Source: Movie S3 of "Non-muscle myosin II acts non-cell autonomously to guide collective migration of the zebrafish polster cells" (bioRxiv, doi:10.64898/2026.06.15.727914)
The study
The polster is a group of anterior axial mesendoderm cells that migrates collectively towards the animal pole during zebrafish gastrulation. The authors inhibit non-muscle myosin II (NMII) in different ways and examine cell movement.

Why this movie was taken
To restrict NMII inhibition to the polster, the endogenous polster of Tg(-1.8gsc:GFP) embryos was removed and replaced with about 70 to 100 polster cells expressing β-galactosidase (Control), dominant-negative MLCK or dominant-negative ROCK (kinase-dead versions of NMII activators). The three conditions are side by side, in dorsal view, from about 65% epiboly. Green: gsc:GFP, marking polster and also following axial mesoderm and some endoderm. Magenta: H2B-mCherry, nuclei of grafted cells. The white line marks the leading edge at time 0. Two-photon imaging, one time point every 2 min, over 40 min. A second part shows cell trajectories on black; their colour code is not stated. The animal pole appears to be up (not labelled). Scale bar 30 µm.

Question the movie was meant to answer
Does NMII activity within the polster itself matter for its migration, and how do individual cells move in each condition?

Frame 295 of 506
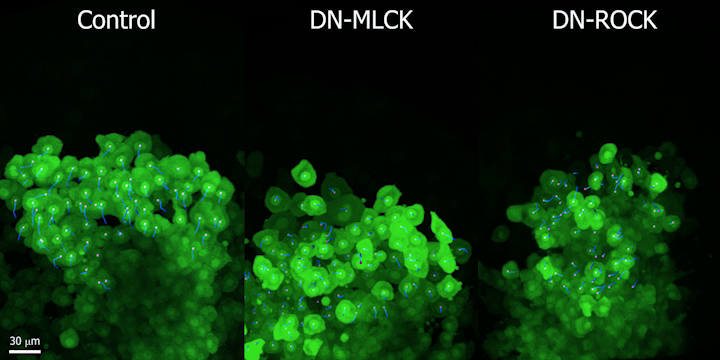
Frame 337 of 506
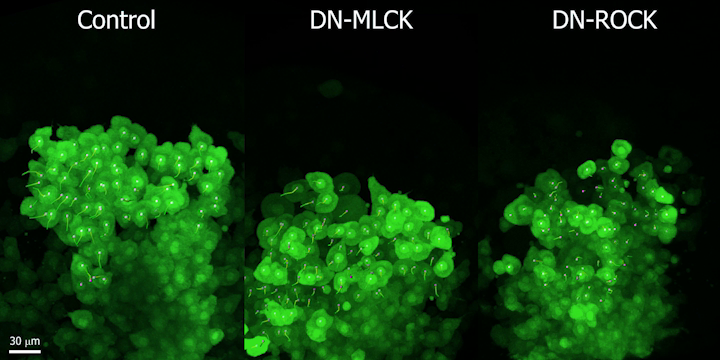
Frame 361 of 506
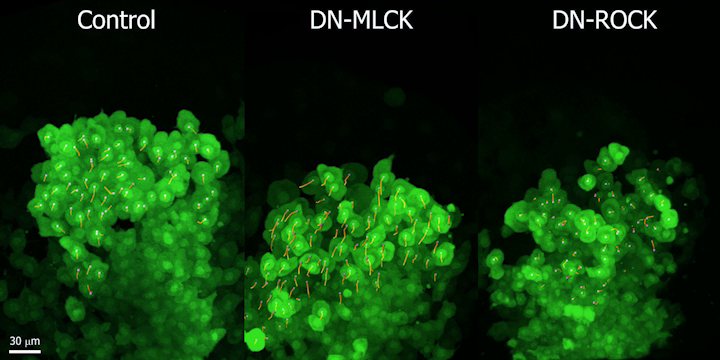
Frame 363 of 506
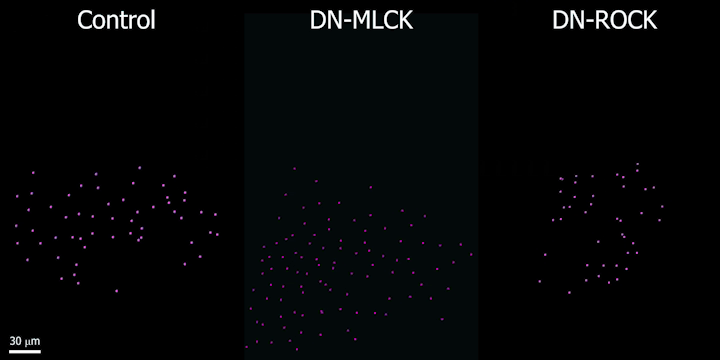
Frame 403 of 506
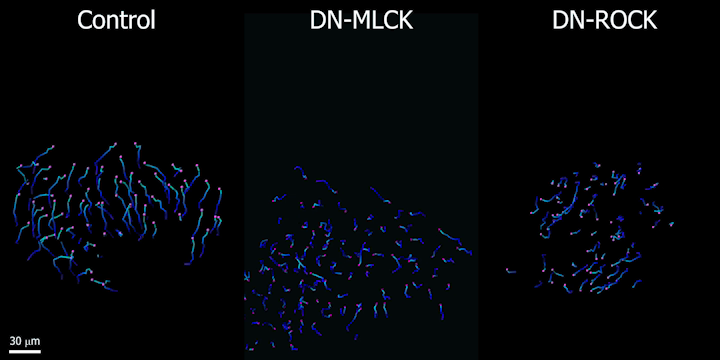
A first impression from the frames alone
DN-MLCK cells switch from disordered to parallel animalward movement. Early path segments are short and bent, then nearly the whole graft lengthens parallel animalward paths about as straight as Control's. Constant low contractility predicts no such switch. Possible causes are delayed mechanical guidance once followers close up, passive carriage, or fading inhibition.

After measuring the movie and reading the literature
Late "alignment" of myosin-inhibited graft: shared host motion
In the one embryo shown, myosin-inhibited grafted cells seem to change from wandering to moving in parallel, but host tissue behind and ahead of them gains motion in the same direction, so being carried or shifted along explains it at least as well as regained guidance.

In the one DN-MLCK replacement embryo shown (1 of the 3 analysed), the grafted cells really do look as if they change behaviour. For about 16 minutes they share no direction (30% of 541 cell-steps within 45 degrees of the animal pole); by the end 71% of 354 do, at about 1.1 um/min. Raw images give the same curve as the tracks. Control is animalward in 18 of 18 steps; DN-ROCK never switches.

What cannot be tested comes first. There is no fixed embryo landmark, protrusions cannot be scored, and the other two grafted embryos are not shown. The cause is therefore inferred.

What can be tested is host motion. Faint host features ahead of the graft move vegetalward in 8 of 8 steps before 16 minutes and animalward in 10 of 10 after. Their velocity follows that of the graft (r = 0.86; 0.67 after removing the common trend by differencing). Host tissue behind also speeds up animalward, from about 0 to 3.5 px per step. Measured against host behind it, the graft gains no animalward velocity at all; against features ahead it loses it. That meets the first reader's own refutation condition and leaves carriage, pushing or movement of the embryo.

Several measurements do not fit a simple version of this. The change is larger ahead (6-7 px per step) than behind (3.5) or in the graft (2.5), so one rigid shift is not enough. Host tissue behind moves animalward about 8 minutes before the graft does, as expected if followers close up and push or guide it. In Control and DN-ROCK, graft and features ahead are only weakly correlated (0.34, 0.16), and in DN-ROCK they move in opposite directions. Individual wandering stays constant once the graft mean is removed, but a uniformly guided group would give that too. I therefore give shared host motion about 70% and follower guidance about 20%. Fading inhibition is less likely because host motion changes as well.

The paper pools all times in Figure 3 and gives no time course; Supplementary Fig. 1G-H covers only the start. I found no drift correction in Methods. It does warn that carried cells' tracks do not report orientation, as did the Sin1 paper, the nearest work I opened. Movies S1 and S2 show no clear equivalent (0 of 2), though ML-7 rises transiently.

The practical message is modest: in this embryo, late straight tracks are not evidence that guidance recovered, and axial velocity here depends on the reference frame.

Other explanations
(a) Delayed mechanical guidance once followers close up: about 20%. For: rear host moves animalward some 8 min before the graft does, and the graft's rear third is animalward before its front third. Against: no gain relative to host; residual neighbour correlation does not rise; non-graft features ahead reverse at the same time by a larger amount. Not excluded, because guided cells would also keep pace with followers and protrusions cannot be scored here. (b) Fading inhibition: about 5%. For: mRNA-driven proteins can dilute. Against: host motion changes too, and residual cell speed is flat. Untested: no phospho-myosin over time. (c) Track-drawing or linking error: under 3%; raw images reproduce it. (d) Focus or brightness change: about 2%; background level changes in early steps but the trend continues after it settles. A part of the main explanation may be tissue coupling with overlying ectoderm in either direction; depth and identity of the features ahead are unknown.

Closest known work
Nearest opened: PMC4339552 (Sin1, same tissue, passages): defective cells migrate at normal pace in a wild-type plate, 'carried by their wild-type neighbours'. Same: tracks follow neighbours, not own ability. Differs: small transplants, not a whole graft, no change in time. The source preprint (opened) states the same principle citing Dumortier 2012 and Boutillon 2022, which my searches did not find and I did not open. PMC6365057 (opened at passages): prechordal plate motion correlates with overlying ectoderm at late gastrulation, and mutant plates slow or move backward; no late switch to order. PMC12227548 (opened at passages): opposing forces on anterior neurectoderm give way to two anteriorward forces at about 8.5 hpf; a possible match to the host reversal ahead of the graft, but a different region and unoperated embryos. PMC5010735 and PMC8481280: abstracts only. Left as new: only the time course in one embryo, that a whole inhibited graft looks aligned when host motion around it changes.

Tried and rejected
Uniform image shift as the whole explanation: rejected, amounts differ between regions. Graft-mean subtraction as proof of no guidance: withdrawn as a test, since it removes any collective order by construction. Pure front-to-rear or rear-to-front spread: rear is slightly animalward early and front changes most; ambiguous. S2 dot tracking: discarded. The fast lone cell ahead of the graft (about 20 px per step at times) was not used as a drift landmark on its own, although the automatic feature set was not screened for it. First whole-movie load failed for memory. Limits: rear windows overlap and GFP of grafted cells may leak in; DN-ROCK tracks are poor; subtracting a noisy reference lowers angle-based order, so the mean velocities are the safer figures.

